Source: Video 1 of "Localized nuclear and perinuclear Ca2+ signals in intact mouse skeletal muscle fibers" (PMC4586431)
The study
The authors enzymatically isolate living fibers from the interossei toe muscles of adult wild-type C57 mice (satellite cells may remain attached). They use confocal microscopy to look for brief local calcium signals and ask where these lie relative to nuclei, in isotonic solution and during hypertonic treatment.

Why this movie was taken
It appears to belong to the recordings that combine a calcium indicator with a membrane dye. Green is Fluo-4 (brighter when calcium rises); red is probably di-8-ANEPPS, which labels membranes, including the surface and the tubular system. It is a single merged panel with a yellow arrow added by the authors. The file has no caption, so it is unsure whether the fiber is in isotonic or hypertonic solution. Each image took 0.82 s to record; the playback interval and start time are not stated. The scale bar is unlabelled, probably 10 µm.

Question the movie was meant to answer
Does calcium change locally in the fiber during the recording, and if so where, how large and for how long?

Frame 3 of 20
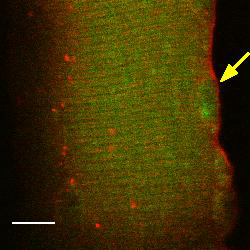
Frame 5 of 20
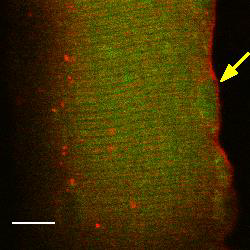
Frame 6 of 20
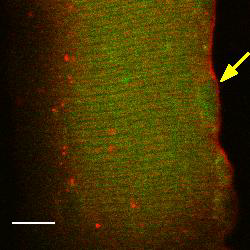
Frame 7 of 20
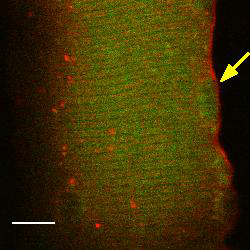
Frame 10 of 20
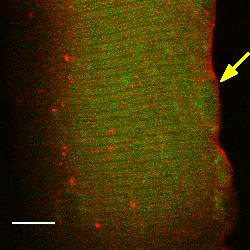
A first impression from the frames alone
One subcellular point fires three times at the pole of a possible nucleus. Frames: strong Fluo-4 foci in frames 3-4, 11 and 18 recur at nearly the same point, while the rest of the pocket changes much less. Known: resting mammalian fibers rarely release calcium locally, and Golgi, mitochondria and microtubules gather around myonuclei, often at their poles. Inference: the fiber may have a privileged release site at a nuclear pole, where voltage-sensor control of ryanodine receptors could be weak or perinuclear ER with IP3 receptors could contribute. A pole site is more specific than a general nuclear association. Nuclear identity and solution are unproven here.

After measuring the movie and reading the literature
Repeated calcium flashes at one likely-nuclear spot
In one osmotically stressed mouse muscle fiber, calcium flashes three times at almost the same micrometre-sized spot in or beside a probable nucleus, which the authors already plot in their Figure 1; the idea that the spot is a special site at the nucleus's tip is not supported.

No DNA stain, satellite-cell marker, z-stack or blocker exists for this fiber, so nuclear identity, depth and mechanism are untested here. The pole claim could be measured and did not hold.

What is seen: at one spot in a dye-poor pocket under the fiber surface, Fluo-4 rises three times (frames 3-4, 11, 18), by about 59%, 40% and 40%, fading over one to three images of 0.82 s. The events reach 9 to 14 robust SD and their centres agree within about 0.3 um. Drift, duplicate frames and clipping are excluded. Placing the fiber's 20 detections at random produced such a triple in 0.05% of trials. One other, much weaker cytosolic site also repeats.

This is already published. Figure 1A-C shows this fiber, outlines the pocket as nuclear shaped, marks the centroid inside and plots three signals with a similar location. The supplement calls the compartment likely a nucleus, in hypertonic solution; the first reader's resting-fiber premise does not apply.

What the first reader added was a pole site. In 3 of 3 onsets the centroid lies about halfway from pocket centre to tip, towards the fiber interior, and 42-43% of the pocket lies at least that far out, so the position is not special. In Video 2, in one of two stained nuclei, hits are also off centre but not at a tip. Against my reading, the strongest Video 3 event lies near one end of a nucleus; but it is outside it and is one prolonged event, while other sites lie along the flank. Figure 2E has an event near the nuclear centre. These few nuclei cannot give a distribution.

Inside or beside the nucleus is unresolved. Between 44% and 97% of an event's half-maximum footprint falls in the pocket, depending on outline and event, and calcium spreads to both sides about equally. Axial resolution is near 2 um, a limit the authors discuss.

On mechanism, only the paper's group data speak: Xestospongin C did not lower the fraction of fibers with nuclear or perinuclear signals, though it slightly lowered the fraction of nuclei and reduced cellular signals overall; dantrolene and nifedipine reduced perinuclear signals and weakened nuclear ones. That is modest evidence for ryanodine-receptor and voltage-sensor involvement, not a test of this site.

The nearest paper is the source itself, and nothing supported is left as new. Observation confirmed, nuclear association likely, pole claim unsupported, interest low.

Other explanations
1) Perinuclear SR/triad release blurred into the pocket: for - footprints straddle the border and spread both ways, authors' caveat about curved nuclei and axial resolution; against - authors' centroid inside; about 45%, overlapping the best explanation. 2) Privileged nuclear pole: for - Video 2's intranuclear hits are off centre (0.41-0.61), and Video 3's strongest perinuclear event is near one end (0.9), which goes against my reading; against - 0 of 3 main-movie onsets at a tip, Fig. 2E event near centre, Video 3 flank sites at 0.08-0.47; about 8%. 3) IP3 receptors: for - Xestospongin C lowered overall cellular signal frequency and slightly lowered the fraction of nuclei; against - the fraction of fibers with nuclear or perinuclear signals did not fall; untested here, about 10%. 4) Satellite-cell nucleus: no marker here; authors saw NLCSs in marker-negative nuclei, but examined only five satellite nuclei under hypertonic treatment; about 10%. 5) Noise, motion, codec: below 2%. 6) Chance coincidence of independent sparks: 0.05% under uniform placement; uniformity is an assumption.

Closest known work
PMC4586431 (opened): same fiber, same three events, same trace; left over is only a pole location, which my measurements do not support. PMC2575405 (opened at keyword passages): osmotically induced release events in intact mouse fibers, and mdx waves repeatedly arising near fiber ends; no nuclear mapping in the passages read. PMC9527928 (opened at keyword passages): review of nuclear and perinuclear sparks and IP3 receptors in cardiomyocytes; different cell.

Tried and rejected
Drift, duplicate frames, whole-pocket brightening and clipping rejected. My earlier remark that amplitudes may be clipped was wrong and is withdrawn. Red as motion check rejected. Pole test with three outlines not supported. Footprint test did not settle inside versus edge. My earlier count of 2 of 2 movies is narrowed to 1 of 2: Video 3's strongest site is one long event. Video 2's two panels show the same fiber, so only the left was counted (21 positive, 5 negative detections). Literature searches found no study of release relative to myonuclear poles; absence there is not proof.

